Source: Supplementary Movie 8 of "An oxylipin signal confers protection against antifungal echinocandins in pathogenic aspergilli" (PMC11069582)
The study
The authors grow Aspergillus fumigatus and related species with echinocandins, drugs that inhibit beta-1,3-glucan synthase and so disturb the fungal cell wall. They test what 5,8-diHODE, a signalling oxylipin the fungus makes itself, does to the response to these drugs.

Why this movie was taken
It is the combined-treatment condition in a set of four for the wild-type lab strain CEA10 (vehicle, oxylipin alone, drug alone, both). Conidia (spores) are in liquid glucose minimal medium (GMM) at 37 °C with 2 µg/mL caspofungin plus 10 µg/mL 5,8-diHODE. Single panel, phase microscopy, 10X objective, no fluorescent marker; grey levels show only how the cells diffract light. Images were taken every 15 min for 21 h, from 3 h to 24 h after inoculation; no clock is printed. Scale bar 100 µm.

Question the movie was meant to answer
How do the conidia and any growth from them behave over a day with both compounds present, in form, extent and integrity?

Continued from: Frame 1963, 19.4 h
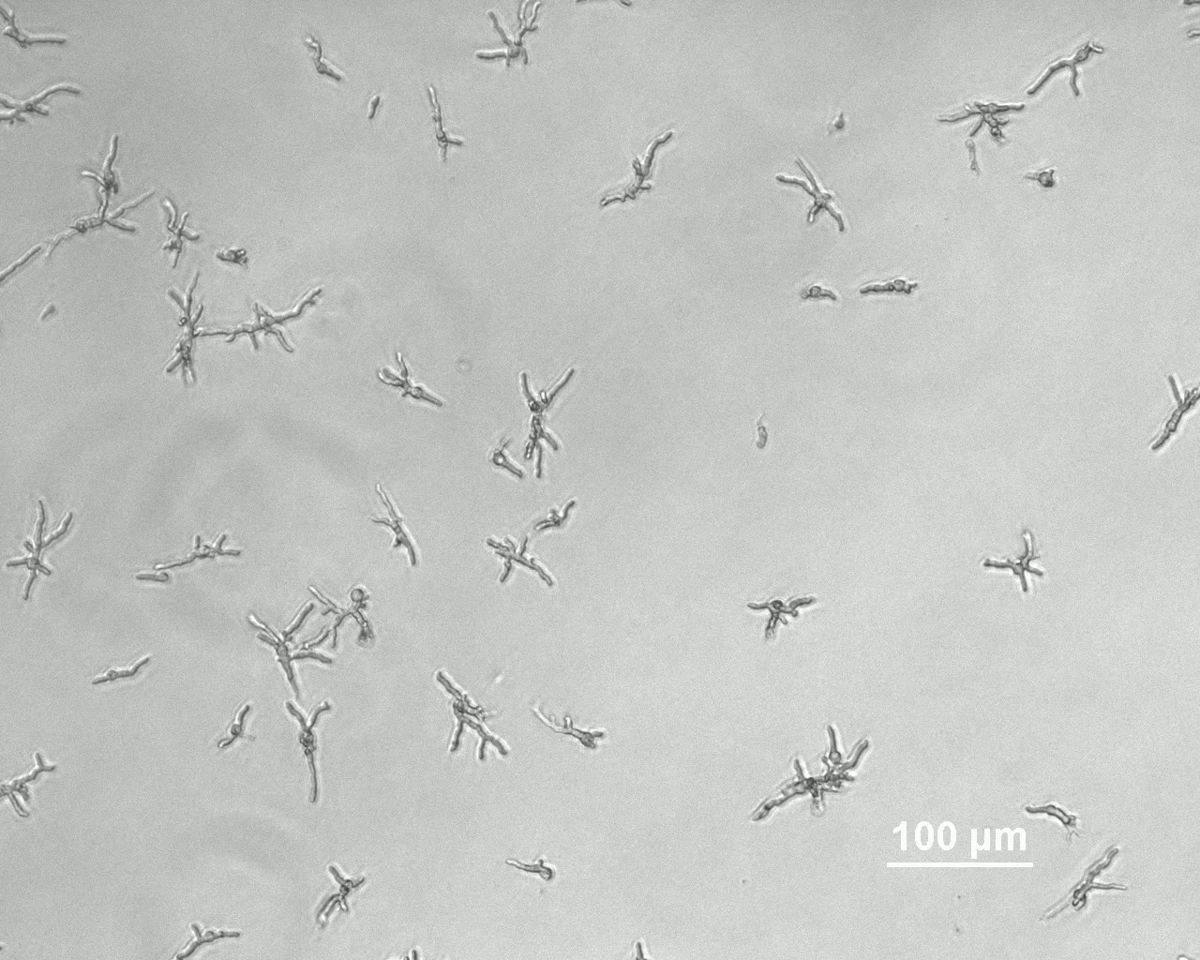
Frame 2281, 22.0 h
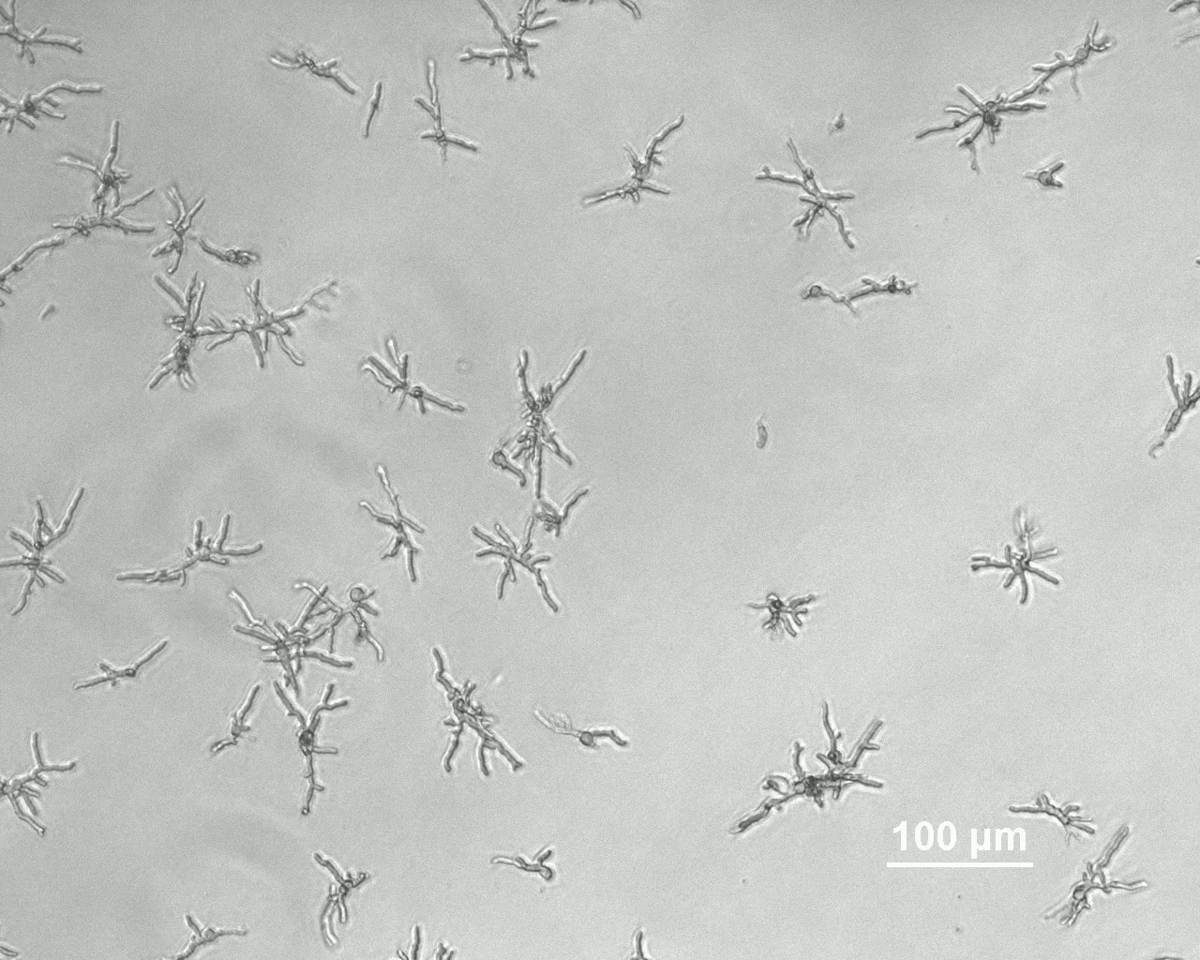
The colonies are losing individual tips while the rest of each colony keeps growing, which strengthens the idea that damage is sealed off by compartment. One short side branch empties at about 19.5 h and three longer tubes between 20.0 and 20.5 h, each within a single 15 min step. Among them is the first tube of a two-ended germling, which pales together with its new side branches, while a tip that had emerged at the spore end about an hour earlier grows on. In one of the touching pair, the forked far arm is solid at 21.5 h and pale along its whole end by 21.75 h, yet branches behind it stay intact. These ends probably burst and leaked, with plugged septa protecting the cytoplasm behind them. Pallor alone is not proof: the upper arm of one rosette blurs from about 20.5 h but keeps lengthening, so it is more likely growing out of the focal plane.

Healthy apices still advance only about 5–7 µm per hour. One small colony gained several stubby tips with almost no increase in span, so its growth went into new polarity sites rather than elongation. Some slow starters are catching up: one short germling roughly doubled to about 37 µm, and a spore left bare when its tube shrivelled at 14–14.5 h now carries two young tubes. A few others remain arrested. More neighbours now touch, but contact alone does not show fusion.

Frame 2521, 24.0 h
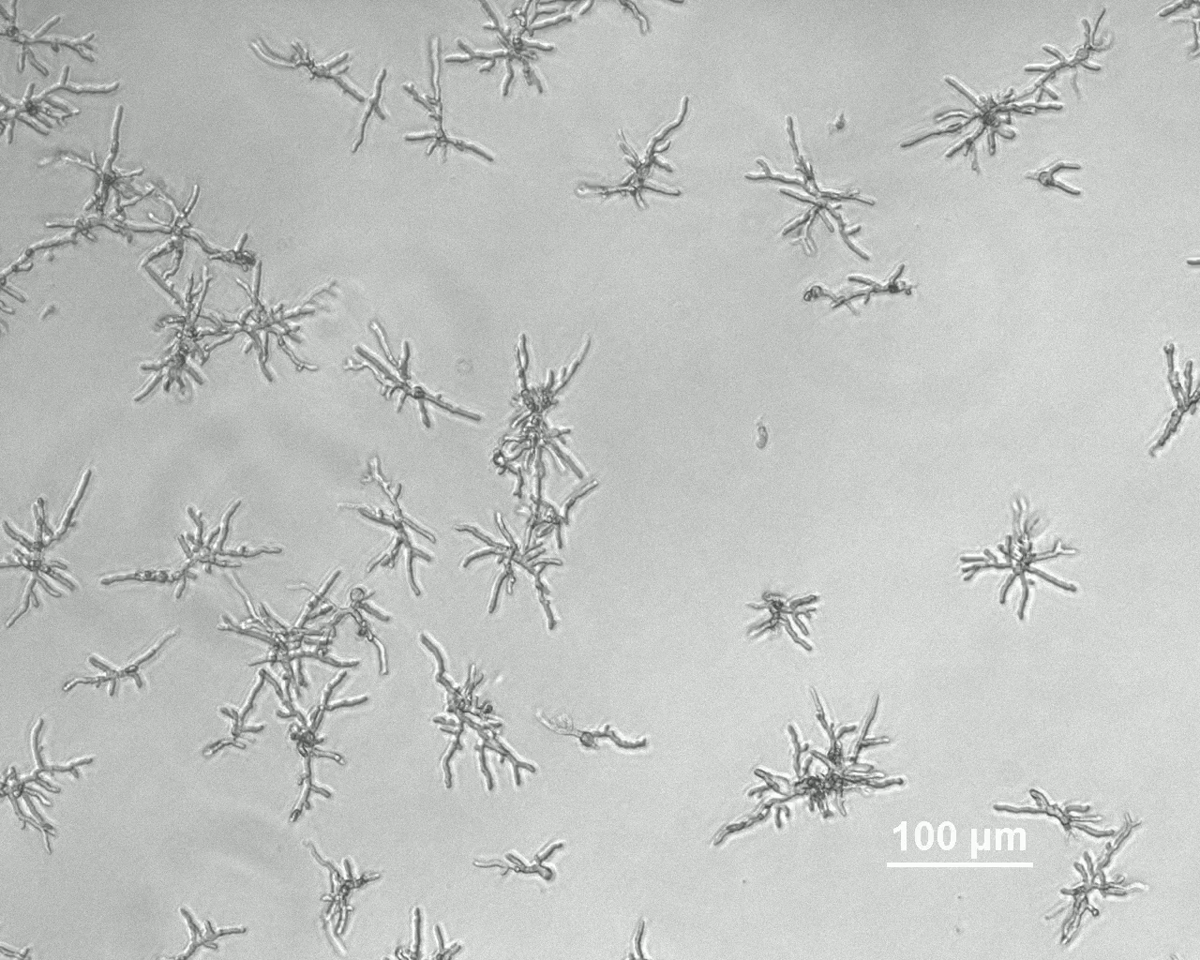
The colonies end the day alive but fragile, still growing through many slow apices while losing some of them. Intact tips keep their pace of about 6–8 µm per hour, and new side branches fill in the colony centres, so even the larger colonies remain dense rosettes about 100 µm across.

Tip failures continue. In a crowded cluster two arms empty, at about 22.75 and 23.25 h, while their neighbours lengthen, and four more tips in other colonies go pale between 23.25 and 23.75 h. Each loss is a sudden step with the outline left in place. One arm's tip does become wide and blurred, but it forks and its side tip keeps growing, so it has not burst.

Emptied tubes are not always the end. Two arms that went pale at 20.0 and 20.5 h darken again from about 22.5 h, and most of their length looks solid by 24 h. Living cytoplasm has probably re-entered them, either by a new hypha growing inside the dead tube or by resealing and refilling, both of which are known in this fungus under caspofungin (PMC12884456). In contrast the first tube of the two-ended germling stays empty while its opposite arm extends about 13 µm.

About four short germlings out of some fifty-five never resumed growth. The combination therefore restricts growth without killing most cells by 24 h.

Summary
*Aspergillus fumigatus* conidia break dormancy, swell, then polarise, sending vesicles to a tip that must build wall as fast as turgor stretches it. Caspofungin weakens that step by inhibiting Fks1. The spores stayed round at 3–5.8 h and had swollen unevenly by 8.5 h, so pre-existing wall probably carried them this far. Tubes emerged from about 9 h, and by 14 h most spores had germinated into short, blunt, often bent germlings. The first burst came between 13.25 and 13.5 h. Growth then spread over many slow apices, each advancing about 5–8 µm per hour: forked germlings at 16.7 h, radiating colonies by 19.4 h, and dense rosettes roughly 100 µm across at 24 h. Tubes or tips emptied suddenly, a few between 13.5 and 16.5 h and more from 19 h on as the number of tips rose. Growth usually resumed behind the loss, probably because plugged septa contained the leaks, and two emptied arms filled again after 22.5 h. Only about four of some fifty-five germlings arrested for good. Damage and regrowth thus ran side by side, with net growth winning.

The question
With both compounds present, conidia swell (8.5 h), germinate (about 9–14 h) and become compact, heavily branched colonies (19.4–24 h) that remain small after a day. Integrity fails locally: single tubes or tips empty within 15 min, while most colonies keep extending. The companion movies of the same strain place this. Vehicle and oxylipin-alone cultures fill the field with mycelium by 24 h, so the stunting comes with caspofungin. With caspofungin alone, germlings begin emptying by 10–11 h, and at 24 h only about 11 of 46 cells are growing colonies, the rest pale or arrested stubs. Adding 5,8-diHODE therefore goes with later first failure and far better survival, but not with normal extension. Later work also found that 5,8-diHODE cotreatment reduces killing of germlings by caspofungin tip lysis, and that both compounds raise wall chitin (PMC13321839). These are single fields, and phase contrast without a viability marker cannot prove lysis.

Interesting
First, emptied tubes can refill. Two arms that paled at 20.0 and 20.5 h darkened again from 22.5 h. I am confident of the darkening, less so of how it happened: a new hypha inside the dead tube, or resealing of the old one. Higher magnification with cytosolic GFP and a septum marker would tell these apart.

Second, a germling whose tube thinned at 14–14.5 h kept a rounded spore, bulged by 16.5 h and carried two new tubes by 22 h, so partial loss need not be death. Propidium iodide with cytosolic GFP, plus strains lacking Woronin bodies, would show whether sealed compartments restart growth.

Third, one large conidium stayed round at 14 h, bore three tubes by 16.7 h and became a nearly symmetric rosette by 24 h. Delayed polarity may let several growth sites mature together, or the oxylipin may favour extra sites. The sequence is clear, but the mechanism is a guess. Imaging tagged polarity proteins and comparing delay with tube number across the four conditions would test it.

